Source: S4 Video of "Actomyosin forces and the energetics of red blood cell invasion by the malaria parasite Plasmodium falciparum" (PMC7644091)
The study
The authors make conditional mutants of parasite myosin motors in blood-stage Plasmodium falciparum and use live video microscopy to film how merozoites (motile parasite cells about 1 µm in size) interact with human red blood cells, testing what each motor contributes.

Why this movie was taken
It is an example from the PfMyoB-cKO line treated with rapamycin, which excises the end of the gene for PfMyoB, an auxiliary myosin found at the merozoite apex. Control parasites of the line received DMSO instead. Mature schizonts were held before egress with a reversible inhibitor, washed, and filmed with fresh red cells in PBS at 37°C. Single brightfield view, 60x objective; no fluorescent marker is shown. Recordings were made at 3 frames per second. The printed clock is in seconds and runs from 0 to 133; letters that appear on frames are the authors' annotations. Scale bar 2 µm.

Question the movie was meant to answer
What do a merozoite with disrupted PfMyoB and the red cell it contacts do, and how long does each change take?

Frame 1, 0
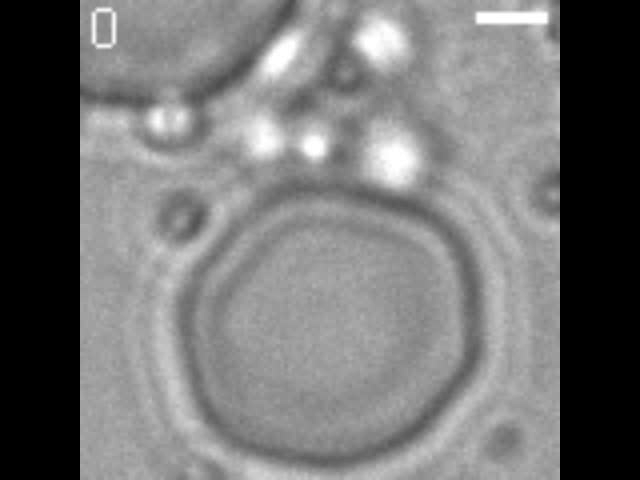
Merozoites, presumably released recently from a schizont outside the view, lie against a fresh red cell, and invasion of that cell has not visibly begun. Several refractile bodies about 1 to 1.5 µm across cluster at one edge of the red cell, and others lie nearby. Most are probably merozoites at different focal heights, though brightfield alone cannot exclude egress debris or residual-body haemozoin. The red cell, about 8 µm wide, keeps a smooth, rounded outline with no pit, spikes or internal parasite, so its spectrin-supported membrane appears undisturbed.

From other work, a merozoite attaches, deforms the host membrane and brings its apex to face it. Rhoptries and micronemes then secrete the RON complex and AMA1, which form a tight junction. PfMyoA, anchored in the pellicle, pulls on actin coupled to surface adhesins and drives the parasite through within tens of seconds; the red cell often crenates afterwards (echinocytosis) and later recovers.

PfMyoB sits at the extreme apex, away from most of the PfMyoA motor [PMC4424349], so it could help initiate entry rather than power it. Rapamycin should have disrupted it here. The timings to watch are therefore deformation, the wait before entry, and entry itself, judged against DMSO controls that this movie does not include.

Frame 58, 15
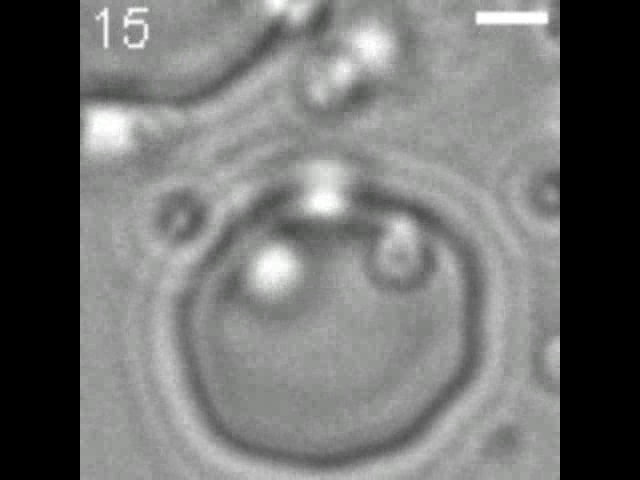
One merozoite has attached to the red cell and is holding on, while others push at the rim beside it. At about 3 s, when the authors' "A" (probably attachment) appears, a merozoite at the rim moves about 1 µm inward over the margin and stops just inside it. It stays within roughly half a micron of that place to 15 s, dimming at 4–5 s, then reappearing as a small ringed body, probably as it tilts or rolls on an adhesive tether. Its image is overlapped for a moment near 10 s, so continuity there is likely rather than certain.

The rim beside it flattens and puckers from about 7 to 12 s as further bodies crowd in, and at 15 s a second merozoite sits in a shallow notch with the dark membrane contour bowed inward beneath it. A third moves freely over the face. Their mobility and engagement strengthen the case that they are merozoites rather than debris, although brightfield cannot show which face each is on.

Early deformation is thought to come from adhesin–receptor binding plus PfMyoA-driven pulling, before the tight junction commits the parasite. Passive membrane wrapping could contribute. If PfMyoB was disrupted, these parasites can still attach and indent the host. No entry is evident, and the rest of the cell remains smooth, without echinocytosis.

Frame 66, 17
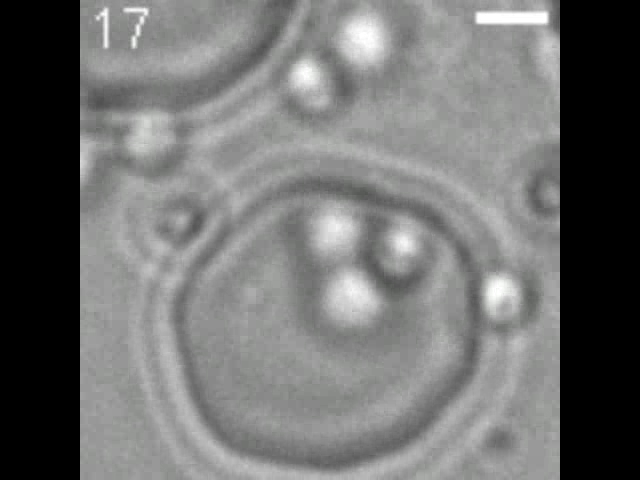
The merozoite that was notching the rim has shifted about 0.8 µm inward, and the red cell membrane has sprung back into a nearly smooth contour outside it within about a second. Known entries take around 10 s [PMC4344246], so this is more likely a parasite rolling or drifting onto the upper or lower face than a completed invasion, although brightfield cannot prove which side of the membrane it occupies. Such fast recovery fits the elastic spectrin network and a deformation not yet held by a tight junction.

The merozoite attached since about 3 s behaves differently: it sharpens but moves only about 0.3 µm, so its bonds are holding. Another crosses the face by over 2 µm, with one abrupt step, and stops beside the other two. PfMyoA-driven surface motility could do this, but so could drift or membrane recoil. Darker shading around the trio may mark a shared indentation, though focus also shifted. A further body arrives at a different part of the rim without clearly denting it. Most contacts remain mobile, and there is no echinocytosis.

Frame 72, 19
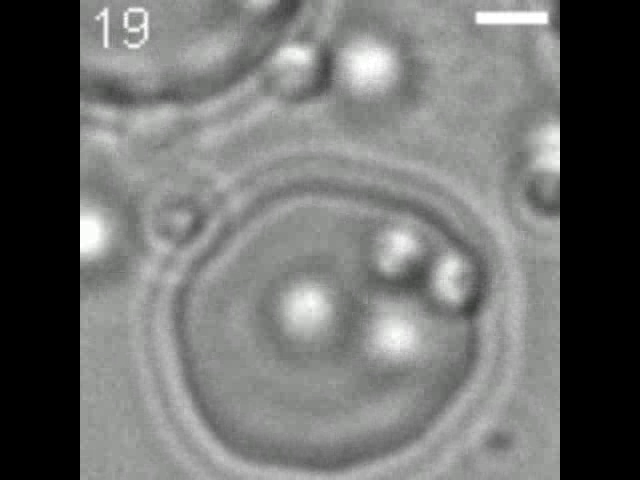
The merozoite newly arrived at the rim now deforms the red cell strongly. Within about a second it goes from touching the outside to interrupting the membrane contour, then lies inside a dark contour that bows outward around it, with a kink at one side. This is probably the host membrane wrapping a parasite that pulls itself in, or the parasite riding onto one face. Either is likelier than entry, which needs a tight junction and usually takes about ten seconds.

The merozoite attached since about 3 s barely moves, so it becomes the inner neighbour of this new rim parasite, with firm attachment the simplest reading. The body that had notched the rim at 15 s does not hold: it drifts inward and is probably the one that leaves the cluster, jumping about 1.8 µm between successive frames. It was not held by a junction, and the trio probably did not share one stable indentation. Such speed exceeds reported P. falciparum merozoite gliding, about 0.6 µm/s [PMC13212327], so Brownian motion or flow explains this jump, and probably the earlier abrupt step, better than PfMyoA.

Another merozoite engages the adjacent red cell's edge. PfMyoB disruption, if achieved, does not prevent strong deformation; neither cell shows echinocytosis.

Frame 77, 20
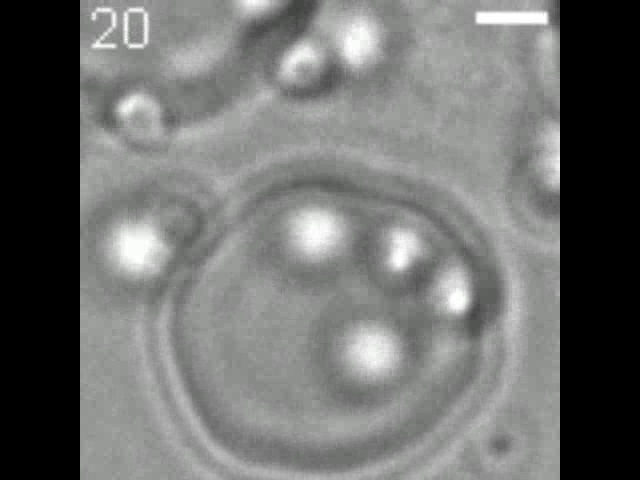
Two merozoites now hold their places at the red cell margin, while two other bodies over its face remain loose. The rim merozoite and its inner neighbour shift only a few tenths of a micron, consistent with adhesin–receptor attachment. The rim parasite goes from rounded to elongated along the membrane, with its bright end shifting toward the kink. It may be rolling or turning its apex toward the host, but apical polarity cannot be read here. The host membrane stays deformed around it rather than springing back, although a focus change late in the interval probably exaggerates the dark band outside it.

The loose bodies move in uneven steps, one by about 2 µm in total, which fits drift or weak, reversible contact better than a junction.

Another merozoite comes into view against the neighbouring red cell's edge, which is locally distorted; the focus change may have revealed it rather than it arriving suddenly. Neither cell shows clear entry or echinocytosis, so the sequence still appears to be in pre-entry deformation.

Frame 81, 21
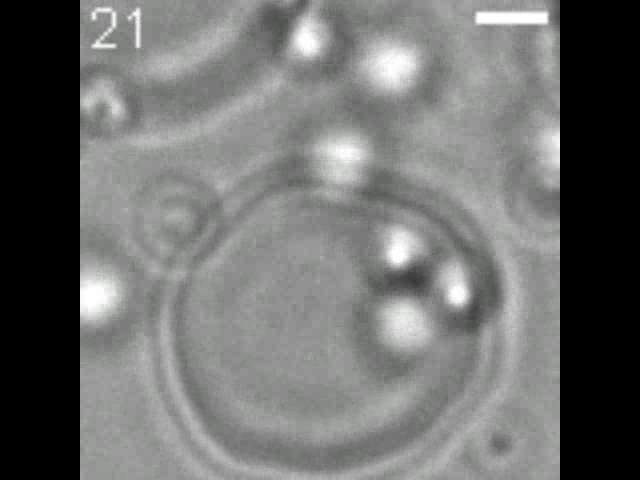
The red cell is now separating held merozoites from loose contacts. One loose body leaves its face, moving about 2 µm outward in a little over a second. As it crosses the margin, the membrane contour runs through its image without visibly bending or being dragged along, so it was probably above or below the rim and at most weakly attached. Drift or release of a few adhesin–receptor bonds would explain this better than a motor-driven exit.

A second loose body jumps about a micron toward the two held merozoites, back, and toward them again. This reversing path fits Brownian motion, perhaps with weak tethering, rather than directed PfMyoA motility. The dark patch between the three varies with its position, so it may be overlapping optical shadow rather than a shared indentation.

The rim merozoite and its inner neighbour scarcely move, and the host membrane stays deformed at the rim. Neither visibly progresses inward, and there is no echinocytosis. Sustained holding suggests firmer adhesion, but a tight junction cannot be inferred.

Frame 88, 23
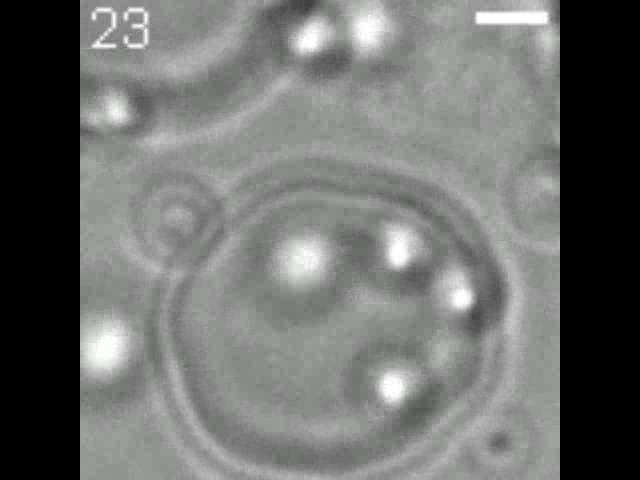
The red cell keeps hold of two merozoites while loose ones keep sampling its surface. The rim merozoite and its inner neighbour move no more than about 0.2 µm, and the host membrane stays thickened and bowed around the rim parasite. Neither parasite progresses inward, so both still look adherent rather than invading.

The body that had drifted outward turns back, pauses just inside the rim for about a second, then jumps over 1 µm in a single frame interval. The earlier exit was therefore not a lasting release. Brownian motion with brief tethering fits better than PfMyoA gliding.

The second loose body leaves the pair, moving almost 2 µm, mostly within the first second, then stays within a few tenths of a micron. It also sharpens, so it has probably settled at a new depth, perhaps newly attached. The dark patch largely disperses as it leaves, supporting the overlapping-shadow reading; a faint pale spot beside the rim merozoite remains ambiguous. There is no echinocytosis.

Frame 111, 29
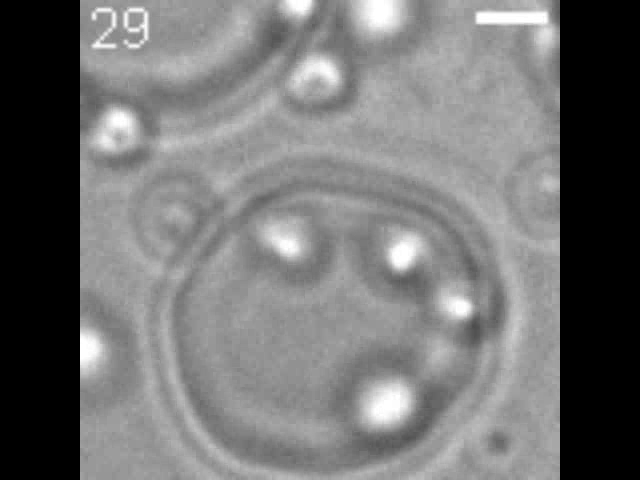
The red cell still holds the same two merozoites, and the outer one is now turning against the membrane rather than entering. For about four seconds the rim merozoite keeps its long axis slanted along the margin. In the last two it swings more perpendicular to the rim, its bright end facing the kink, while its centre shifts only about 0.3 µm. It may be reorienting its apex, the step that normally precedes junction formation, but rolling on a tether would look the same. The dark band outside it narrows, suggesting that the host membrane is partly relaxing, though focus may contribute. Its inner neighbour stays put.

Both loose bodies wander, one by about 1.5 µm within a second, so the earlier suggestion that one had newly attached is not supported. At the adjacent red cell, a merozoite moves about 1 µm away from the edge, so that contact was probably reversible. Neither cell shows entry or echinocytosis; if PfMyoB is disrupted, the rim merozoite has spent roughly ten seconds in contact without entry.

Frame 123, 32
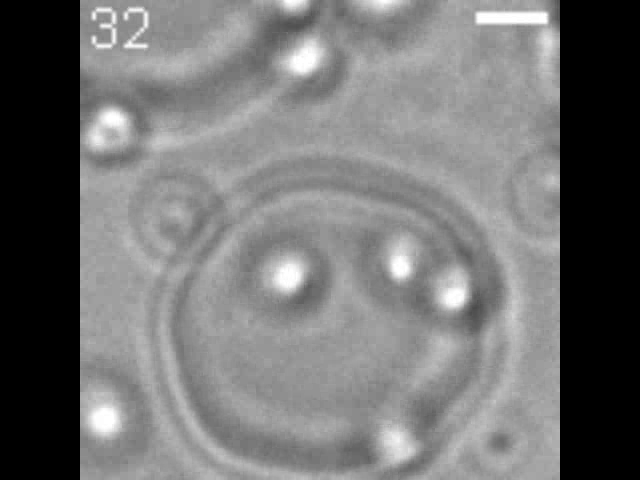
The red cell still holds its two merozoites without letting either in, and the rim parasite's orientation has not locked. Its long axis rocks from pointing toward the kink to lying more nearly along the margin, with its centre shifting only about 0.4 µm, so the turn at 29 s looks more like pivoting on an adhesive tether than committed apical alignment. The host membrane stays kinked and darkly bowed around it, suggesting that adhesion still loads the membrane. Its inner neighbour shifts about 0.3 µm and tilts late in the interval.

One loose body hovers for over a second, then dims and moves about 1 µm to another part of the rim within the next second or so. That probably reflects a change of depth during drift rather than entry; the margin there shows no clear invagination. The other loose body wanders back and forth.

At the adjacent red cell, the merozoite returns to the edge, supporting reversible contact. Neither cell shows echinocytosis.

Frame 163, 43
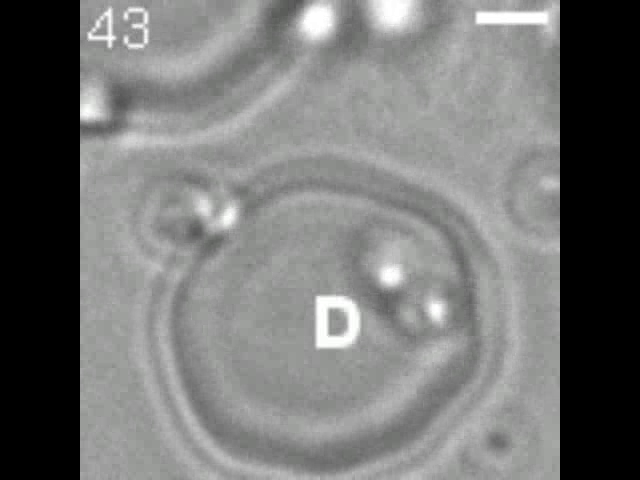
The red cell is now being deformed by its two held merozoites. For about six seconds they barely move; then between 38 and 43 s both change shape and orientation. They turn side by side around 41 s above a dark fold, with the rim sharply kinked beside them. By 43 s the outer one lies about 0.7 µm further inward, dark contours border both, and the rim outside is nearly smooth. The membrane is probably being pulled around them by adhesins coupled to PfMyoA, though focus and rolling contribute. The authors' "D", probably deformation, appears at 43 s, about 40 s after "A", so they probably score this stronger phase rather than the earlier puckering I described. Published averages for contact to the start of entry are only 9–13 s [PMC4344246], so this pre-entry phase is already long. Entry cannot yet be claimed.

One loose body leaves the face by 38 s. A merozoite, perhaps the same one, then wedges between the red cell and a pale, rounded body beside it, locally interrupting the rim contour from 41 s. The body near the opposite rim leaves without entering, supporting drift. There is no echinocytosis.

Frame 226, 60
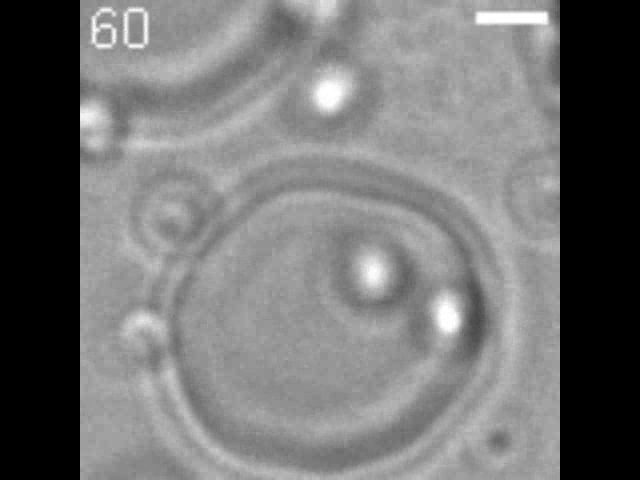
The host membrane lets its two held merozoites move apart, and the inner one then turns in place against the surface. The pair crowds to little over 1.2 µm at 46 s, then separates to a little over 2 µm by 51 s. The outer one returns to the rim, where the contour bows darkly outside it, so its inward shift at 43 s was reversible, not the start of entry. It then slides about 1 µm along the margin. At 49 s a teardrop-shaped dark contour encloses the inner parasite and tapers toward the outer one, probably a stretched membrane fold; by 51 s it has rounded into a halo.

From about 53 to 60 s the inner merozoite's long axis rotates by roughly 110–120°, mostly in one clockwise sweep between 56 and 60 s, while its centre stays within a few tenths of a micron. A steady turn on a fixed point fits an attached parasite pivoting about its contact, and is less like random tumbling. PfMyoA acting through surface adhesins could drive it; Brownian rotation on a tether remains possible. The authors describe swirling of attached merozoites before entry in this line and in wild type, so the turn is not by itself a mutant effect. The halo could be a shallow pit beneath it, or defocus.

The wedged merozoite moves along the opposite margin, denting it until about 51 s, then shifts outward. The rim is smooth by 54 s, consistent with elastic spectrin recoil. About 57 s after "A", neither entry nor echinocytosis is evident; without controls, this wait cannot be attributed to PfMyoB loss.

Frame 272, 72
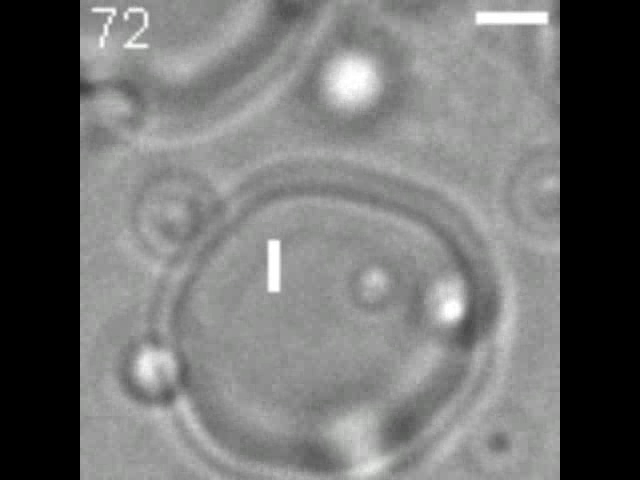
The inner merozoite is now probably entering the red cell through its upper or lower face. The authors' "I", probably invasion, appears at 65 s, about 62 s after "A" and 22 s after "D". From then the parasite changes from a bright body with a broad halo to a small, dim body with a thin ring by 72 s, losing roughly 40% of its brightness above the host background while travelling only about 0.3 µm sideways. Its neighbours and most of the rim keep their focus, so it has changed depth or surroundings. The shrinking halo fits a pit closing as PfMyoA pulls the parasite through a tight junction, and haemoglobin-rich cytoplasm would lower its contrast. Brightfield cannot show the junction, and detachment in depth would look similar, but the steady fading favours entry.

The outer merozoite stays at the rim. Another dents the opposite margin at 66 s, but the membrane recoils by 68 s as it slides on, so deformation alone does not commit a parasite. Echinocytosis has not begun. If PfMyoB is disrupted, entry is apparently still possible.

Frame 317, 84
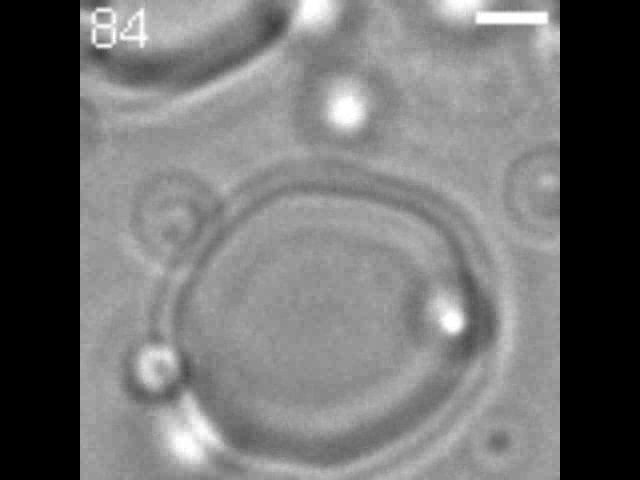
The inner merozoite has probably finished entering the red cell. Over about eight seconds its image shrinks to a pale speck at 76 s, vanishes for a moment, and becomes a faint dark smudge by 78–80 s, which weakens further but can still be made out in place at 84 s, all within about 0.3 µm of sideways travel. A PfMyoA-driven passage through a face and closure of the pit behind it would fit, with haemoglobin nearly matching the parasite's refractive index. The pale-to-dark switch could also come from moving through focus, but a detached parasite would be expected to drift, and the mark stays put. Another of the authors' recordings of this treated line shows the same fade from bright body to dark mark during scored invasion through a face. The authors' "I" goes off at 81 s, implying about 16 s of scored entry if the letter spans it, a little longer than the published 10–11 s averages [PMC4344246].

The outer merozoite straddles the rim from 76 to 80 s, stretched and interrupting the contour, then returns inside it, so its hold still does not become entry. Another slides along the opposite margin without sustained invagination. A faint concentric shadow appears inside the red cell, perhaps a slight shape change or focus; the rim has no spikes, so echinocytosis has not begun.

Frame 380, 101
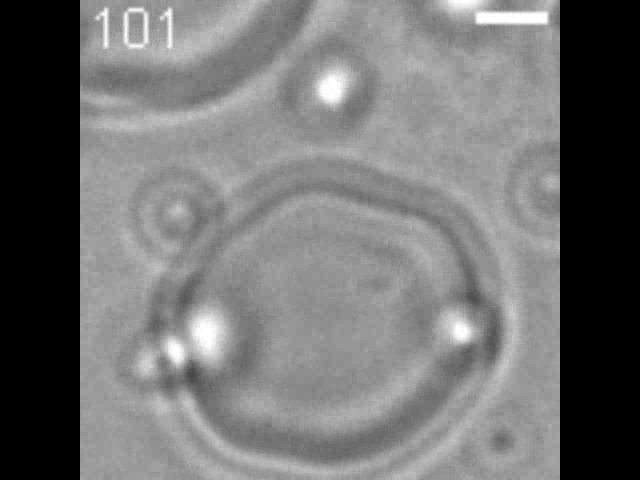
The red cell is in the quiet interval between probable invasion and any clear host reaction. About 20 s after the authors' "I" went off, its rim has no spikes; the contour flattens slightly near the held merozoite, too little to call echinocytosis. Published averages from the end of entry to crenation are 31–38 s [PMC4344246], so this lag is not unusual.

The faint dark speck where the inner merozoite faded remains throughout, moving only a few tenths of a micron and becoming easier to see from about 93 s. This is probably the internalised parasite in its vacuole, and its persistence favours entry over detachment, although focus contributes to its contrast.

The outer merozoite remains tethered at its dark membrane kink, shifting only about 0.4 µm. At the opposite margin, a ring-like body stays attached while a loose merozoite wanders across the face, to the rim and back, then meets it by 98 s. By 101 s several bright bodies overlap there and the contour is disturbed, probably by renewed contact rather than a second entry.

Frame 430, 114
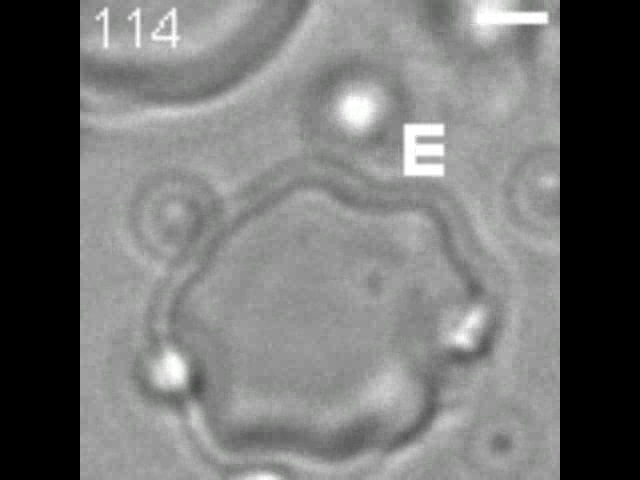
The red cell is now undergoing echinocytosis. The authors' "E", probably echinocytosis, appears at 108 s, about 27 s after "I" went off. The rim first undulates gently, then buckles faster after 110 s into several broad lobes by 114 s, some away from any attached parasite. The visible edge of the adjacent red cell stays smooth, arguing against a bath-wide effect. The slight flattening at 101 s was probably the onset.

This timing fits entry of the inner merozoite but does not prove it. In other work, merozoites stopped by cytochalasin D or by blocking the AMA1–RON2 junction still triggered echinocytosis, which points to rhoptry release as the trigger [PMC4344246]; the outer merozoite could therefore have contributed without entering. Calcium entry, potassium and water loss, or parasite lipid added to the membrane's outer leaflet have been proposed; this movie cannot distinguish them. The better evidence for entry is the small speck, which stays put and darkens as the internal concentric shadow fades, consistent with changing cell thickness.

The outer merozoite remains attached and elongates as membrane folds beside it. Across the cell, two merozoites press inside a bowed contour at 110 s, but by 112 s one is back at the rim and the contour has recoiled, so neither entered there.

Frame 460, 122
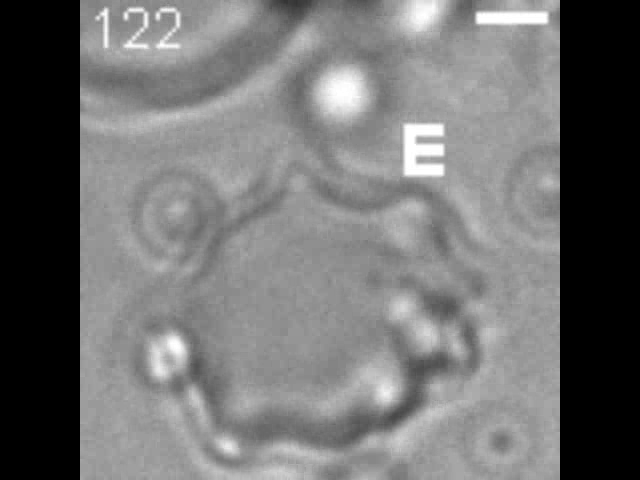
The red cell's echinocytosis is deepening from broad lobes into sharper projections, as expected if its outer membrane leaflet and cytoskeleton are coming out of balance. From 114 to about 120 s the lobe at the upper rim narrows gradually to a point. Between 121 and 122 s the margin around the outer merozoite crumples abruptly into dark folds with several bright spots, suggesting local buckling where adhesion already strains the membrane. Another bright spot brightens steadily within a lower lobe from 118 s; it is probably a projection turned toward the viewer and focusing light, though another parasite cannot be excluded. The rim fades from focus beside the opposite merozoite, consistent with the cell losing its flat shape.

The probable internal parasite stays in place to about 120 s, then becomes hard to distinguish as the overlying cell distorts. The outer merozoite is now obscured by folds, so its apparent inward spread is not evidence of entry. A loose body approaches the upper rim at 117 s and retreats without an obvious new dent. The adjacent red cell remains smooth.

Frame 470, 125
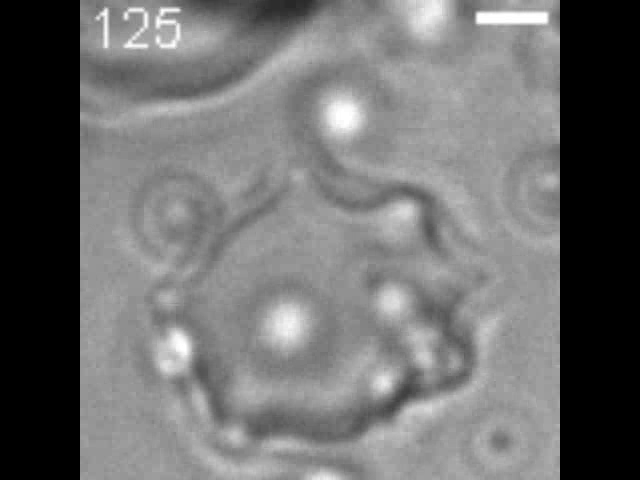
The red cell's echinocytosis is spreading from its rim, probably onto its face. A diffuse pale patch that has grown over the face since about 123 s condenses between 124 and 125 s into a bright, dark-ringed spot about 1 µm wide, about 1 µm nearer the held parasites. Because it brightens abruptly out of the patch, it is probably a spicule rising toward or away from the viewer and focusing light. Several such spots appear on a crenated host in another of the authors' recordings. A loose merozoite coming into focus would look similar, and this is not evidence of parasite growth or a second entry.

Around the outer merozoite, the membrane folds flatten by 124 s, leaving a small bright spot just outside the dark margin, then bow outward around it by 125 s. Local buckling is therefore still reversible, and the tangled spots cannot be assigned to parasite or membrane. A small bulge also emerges beside the opposite merozoite, while the upper point persists.

The authors' "E" goes off within second 124, about 16 s after it appeared, but the cell remains crenated, so this does not mark recovery. The adjacent red cell's edge remains smooth.

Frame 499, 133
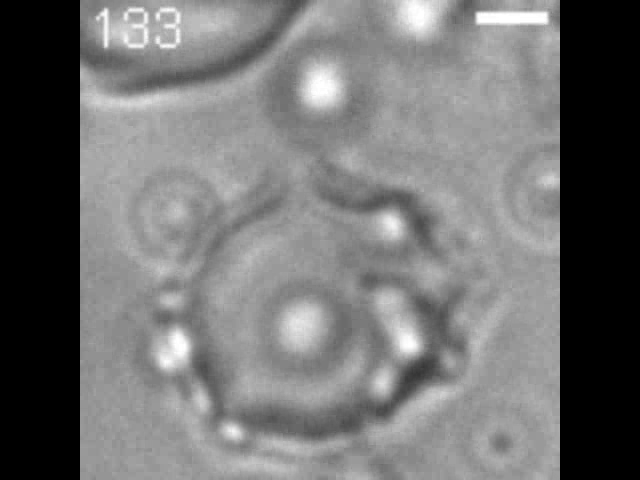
The red cell's echinocytosis has reached a near-plateau, and the movie ends without recovery. Around the outer merozoite, the bowed margin collapses into tight dark folds between 125 and 126 s. A bright, elongated profile inside them then largely holds to 133 s, but parasite and folded membrane remain inseparable. The central spot persists, broadening slightly and shifting only about 0.5 µm, which favours a spicule over a loose merozoite.

The membrane has probably settled into a new balance of leaflet area, volume and spectrin tension; in other work, recovery takes 5–10 minutes [PMC4344246]. Another merozoite reaches the lower rim at about 130 s and is gone by 133 s without a lasting dent. The opposite one tilts briefly but stays attached. The adjacent red cell remains smooth.

Overall, by the authors' letters, "A" to "D" took about 40 s, "D" to "I" about 22 s, scored entry about 16 s, and its end to "E" about 27 s. If PfMyoB is disrupted, it is not strictly required for entry. The 62 s from attachment to entry is long beside published averages of 9–13 s, but only controls filmed the same way could show a delay.

